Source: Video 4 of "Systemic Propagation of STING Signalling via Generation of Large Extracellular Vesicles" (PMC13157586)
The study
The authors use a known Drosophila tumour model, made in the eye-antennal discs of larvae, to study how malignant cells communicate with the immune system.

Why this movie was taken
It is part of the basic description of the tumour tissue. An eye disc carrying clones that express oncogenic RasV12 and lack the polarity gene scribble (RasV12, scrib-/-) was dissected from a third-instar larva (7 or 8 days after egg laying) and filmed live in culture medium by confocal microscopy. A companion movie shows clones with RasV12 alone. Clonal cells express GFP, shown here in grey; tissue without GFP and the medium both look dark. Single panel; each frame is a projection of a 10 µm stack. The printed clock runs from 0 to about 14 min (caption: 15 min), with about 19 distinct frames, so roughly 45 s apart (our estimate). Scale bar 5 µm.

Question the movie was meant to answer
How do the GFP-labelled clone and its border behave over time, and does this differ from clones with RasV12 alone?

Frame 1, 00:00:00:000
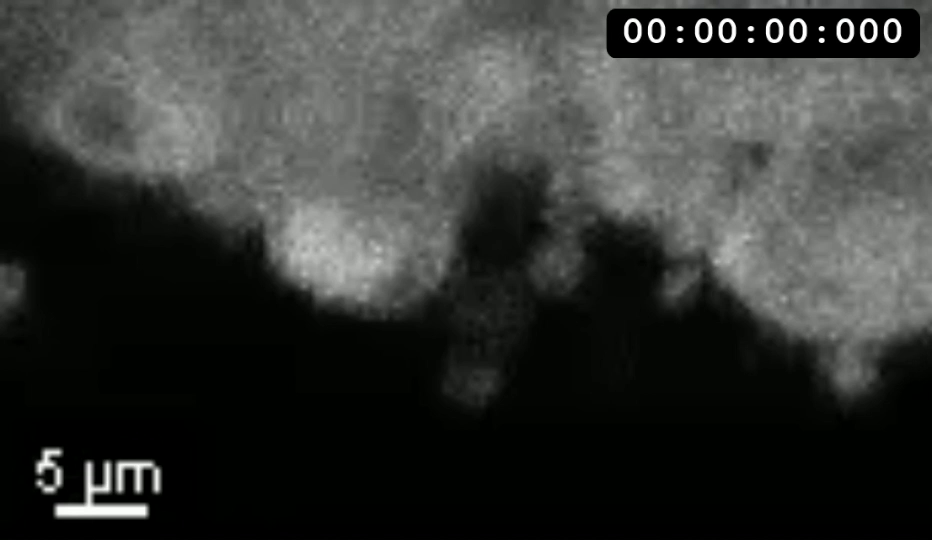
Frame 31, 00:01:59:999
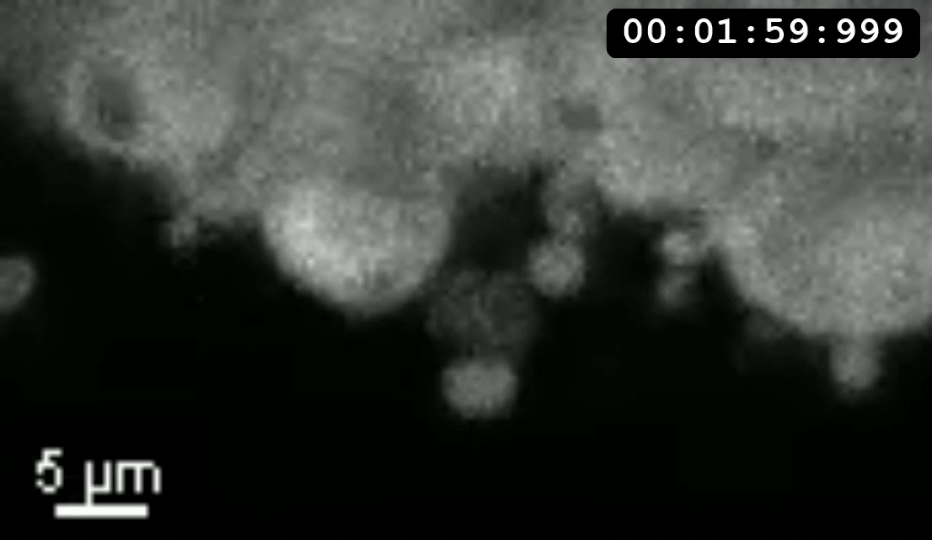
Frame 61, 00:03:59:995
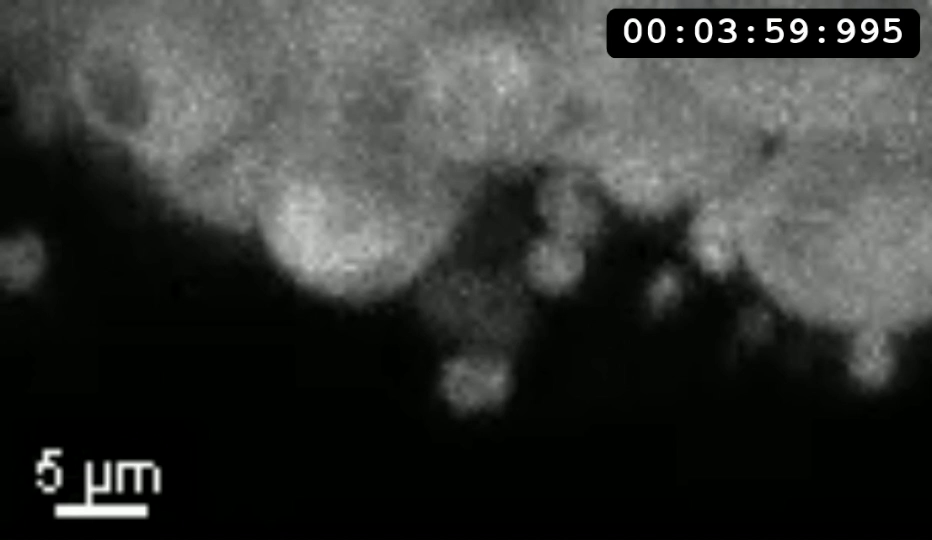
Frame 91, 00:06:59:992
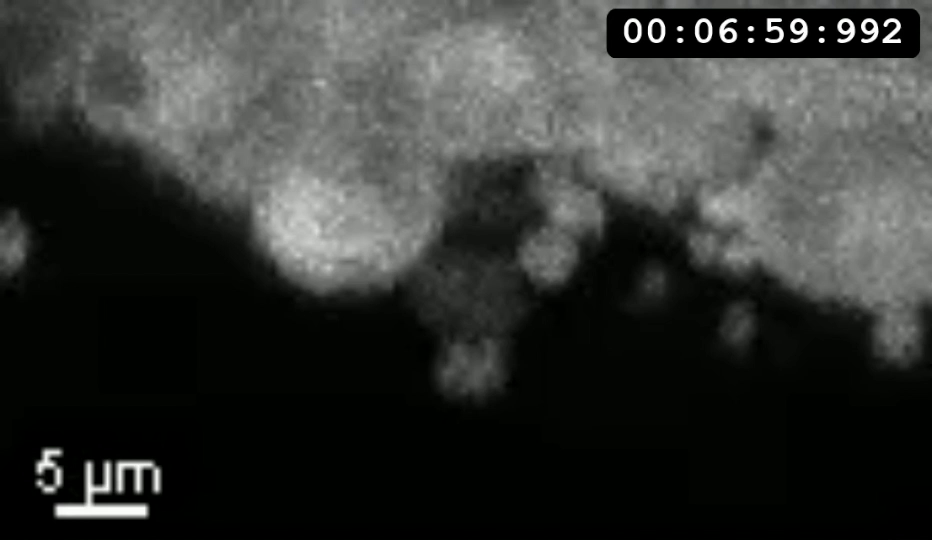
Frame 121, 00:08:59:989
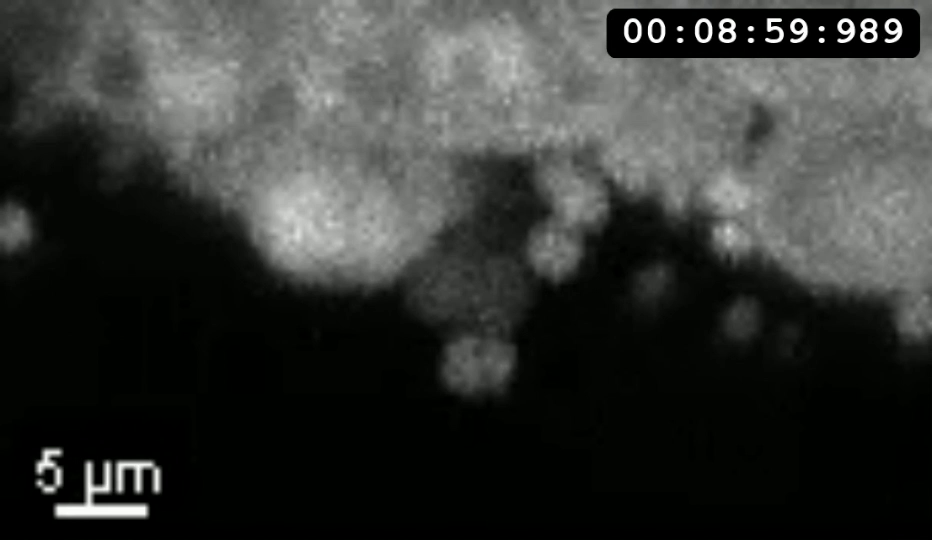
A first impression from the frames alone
Clone cytoplasm is drawn out, beads, and parts into micrometre-sized bodies outside the border. Seen: a small body beyond the notch becomes part of one stretched projection (frame 21), then two touching beads (frame 31). By about frames 52-61 a dark gap separates a border knob from an outer bead of about 2 µm, while another faint body of similar size becomes distinct outside the lobe. Inference: this could be how an invasive-type clone makes very large vesicles or cytoplast-like fragments, by stretching and pearling rather than simple outward budding. The outer body was already present at the start and a thin tether may be unseen, so release is not proven. Apoptotic fragmentation could look the same.

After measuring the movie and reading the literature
Gaps open between tumour edge and nearby bodies
In one film of a fly tumour, gaps open beside two GFP-filled bodies about 2 micrometres wide, but one body was there from the start and the tumour edge did much of the moving, so stretching, beading and release are not shown; the paper already reports that these tumours shed such bodies.

What cannot be tested comes first. With cytosolic GFP, about 45 s between pictures and a 10 µm projection, this movie cannot show membrane continuity, scission, release or cell death. Any mechanism is inference, and it rests on two bodies in one movie.

The source paper already reports that RasV12,scrib-/- clones shed GFP-filled bodies averaging 1.74 µm, and its Figure 1b marks 'blebs and EVs' in what appears to be this field. The narrower question is whether cytoplasm is drawn out, beads and parts.

The gaps are real. Beside 2 of 2 bodies followed, the signal linking body to border falls: for A from 0.63 to 0.26 of its peak between frames 41 and 51; for B from 1.00 to 0.19 between frames 51 and 91. The elongated link and paired beads occur for A only, over two or three pictures.

Drawing-out is not shown. A is outside and linked from the first picture, and its size and brightness show no trend. As its gap opens, the inner knob moves 0.42 µm away and A 0.05 µm. Two separate, summed blurred bodies match the paired-bead valleys at frames 31 and 41. B's gap later refills to 0.53 and reopens, so in 1 of 2 cases a gap was reversible and cannot mean fission.

Several measurements speak the other way. Frame 21 holds more signal between the beads than the model, and stricter overlap models predict deeper valleys than seen. A follows the knob by 0.34 µm from frame 31 to 51, as a link would predict. B moves 1.43 µm sideways while the edge retreats 1.2-1.3 µm, so the border is not the only mover. Drift could not be corrected. Video 9 shows thin GFP strands in the same genotype. A real bridge is therefore not excluded.

Release is not shown either: A moves too little for a free sphere, so it is probably held, by a thread too thin to see, by matrix or by glass (calculation). One left body that appears to move off and vanish is a better release candidate, n=1.

Detached bodies were abundant in Video 5 and nearly absent in one RasV12 and one Sting-RNAi movie. The stretching sequence was traceable in 0 of 4 other movies.

Retraction leaving held bodies, as in blebbisomes, remains possible. But in Figure 5, Fak knockdown lowers EV number without lowering edge movement, so edge movement alone does not explain shedding. The shedding is known; what is left is a small, unproven detail.

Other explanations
1. Stretching, pearling, fission: about 15%. For: filled link (frame 21), two beads (31), gap (51), A follows the knob by 0.34 µm, and Video 9 (same genotype) shows thin looped GFP strands at a clone edge, so strands can form, though none was seen to bead into bodies in the pictures viewed. Against: 1 of 2 bodies only, one supporting picture, A preformed, no size or flux change, B's gap reversible.
2. Border retracts and leaves held bodies: about 15%. For: knob moves more than A; edge retreats 1.2-1.3 µm with B nearly still in that direction. Against: B moves sideways; no thread seen; no drift correction.
3. Apoptotic fragments: untested for these bodies. The paper's text says Dronc and Drice/Dcp-1 knockdown do not alter EV counts, which argues only against apoptosis as the general source.
4. Projection or focus: can fake contact or parting, notably A's late dimming (peak 77 at frame 111, 34 at 131).
5. Compression or duplicated frames: rejected; neighbouring pictures differ and are not blends.

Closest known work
Nearest: PMC13157586 (source, opened): same movie, bodies and size, interpreted as large EVs shed by blebbing. Left over: only the fine account of two bodies parting, one relinking.
PMC11906356 (blebbisomes, opened passages): a cell part stays attached while the cell retracts, joined by a nanotube later severed. Same geometry as rival 2; differs in crawling cultured cells, 10 µm average size, seen nanotube.
PMC4490561 (beaded apoptopodia, opened passages): dying monocytes make bead strings that fragment into 1-4 µm bodies. Closest to rival 1; differs in cell type and shown apoptosis.
PMC4484459 (large oncosomes, opened passages): 1-10 µm EVs from shed blebs.
PMC6461924 (opened passages): blebbing tumour cells shed 0.3-3.3 µm vesicles.
PMC11473597 (migrasomes, abstract only).

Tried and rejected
Local-maximum tracker jumped to the border: discarded. Registration: near-zero values in most regions, likely pinned by static texture, so unusable. Edge-distance versus saddle correlation: geometrically expected, not counted as support. My earlier statement of a 2.6 µm retreat came from one column (760) over frames 41-121; averaged over the 40 px next to B it is 1.9-2.0 µm over frames 41-121 and 1.2-1.3 µm over 41-91, and the latter is now used. Detached-body count: simple thresholds, unequal fields, one movie per genotype; it also counts the bead on the dim cell. Supplement page view refused.

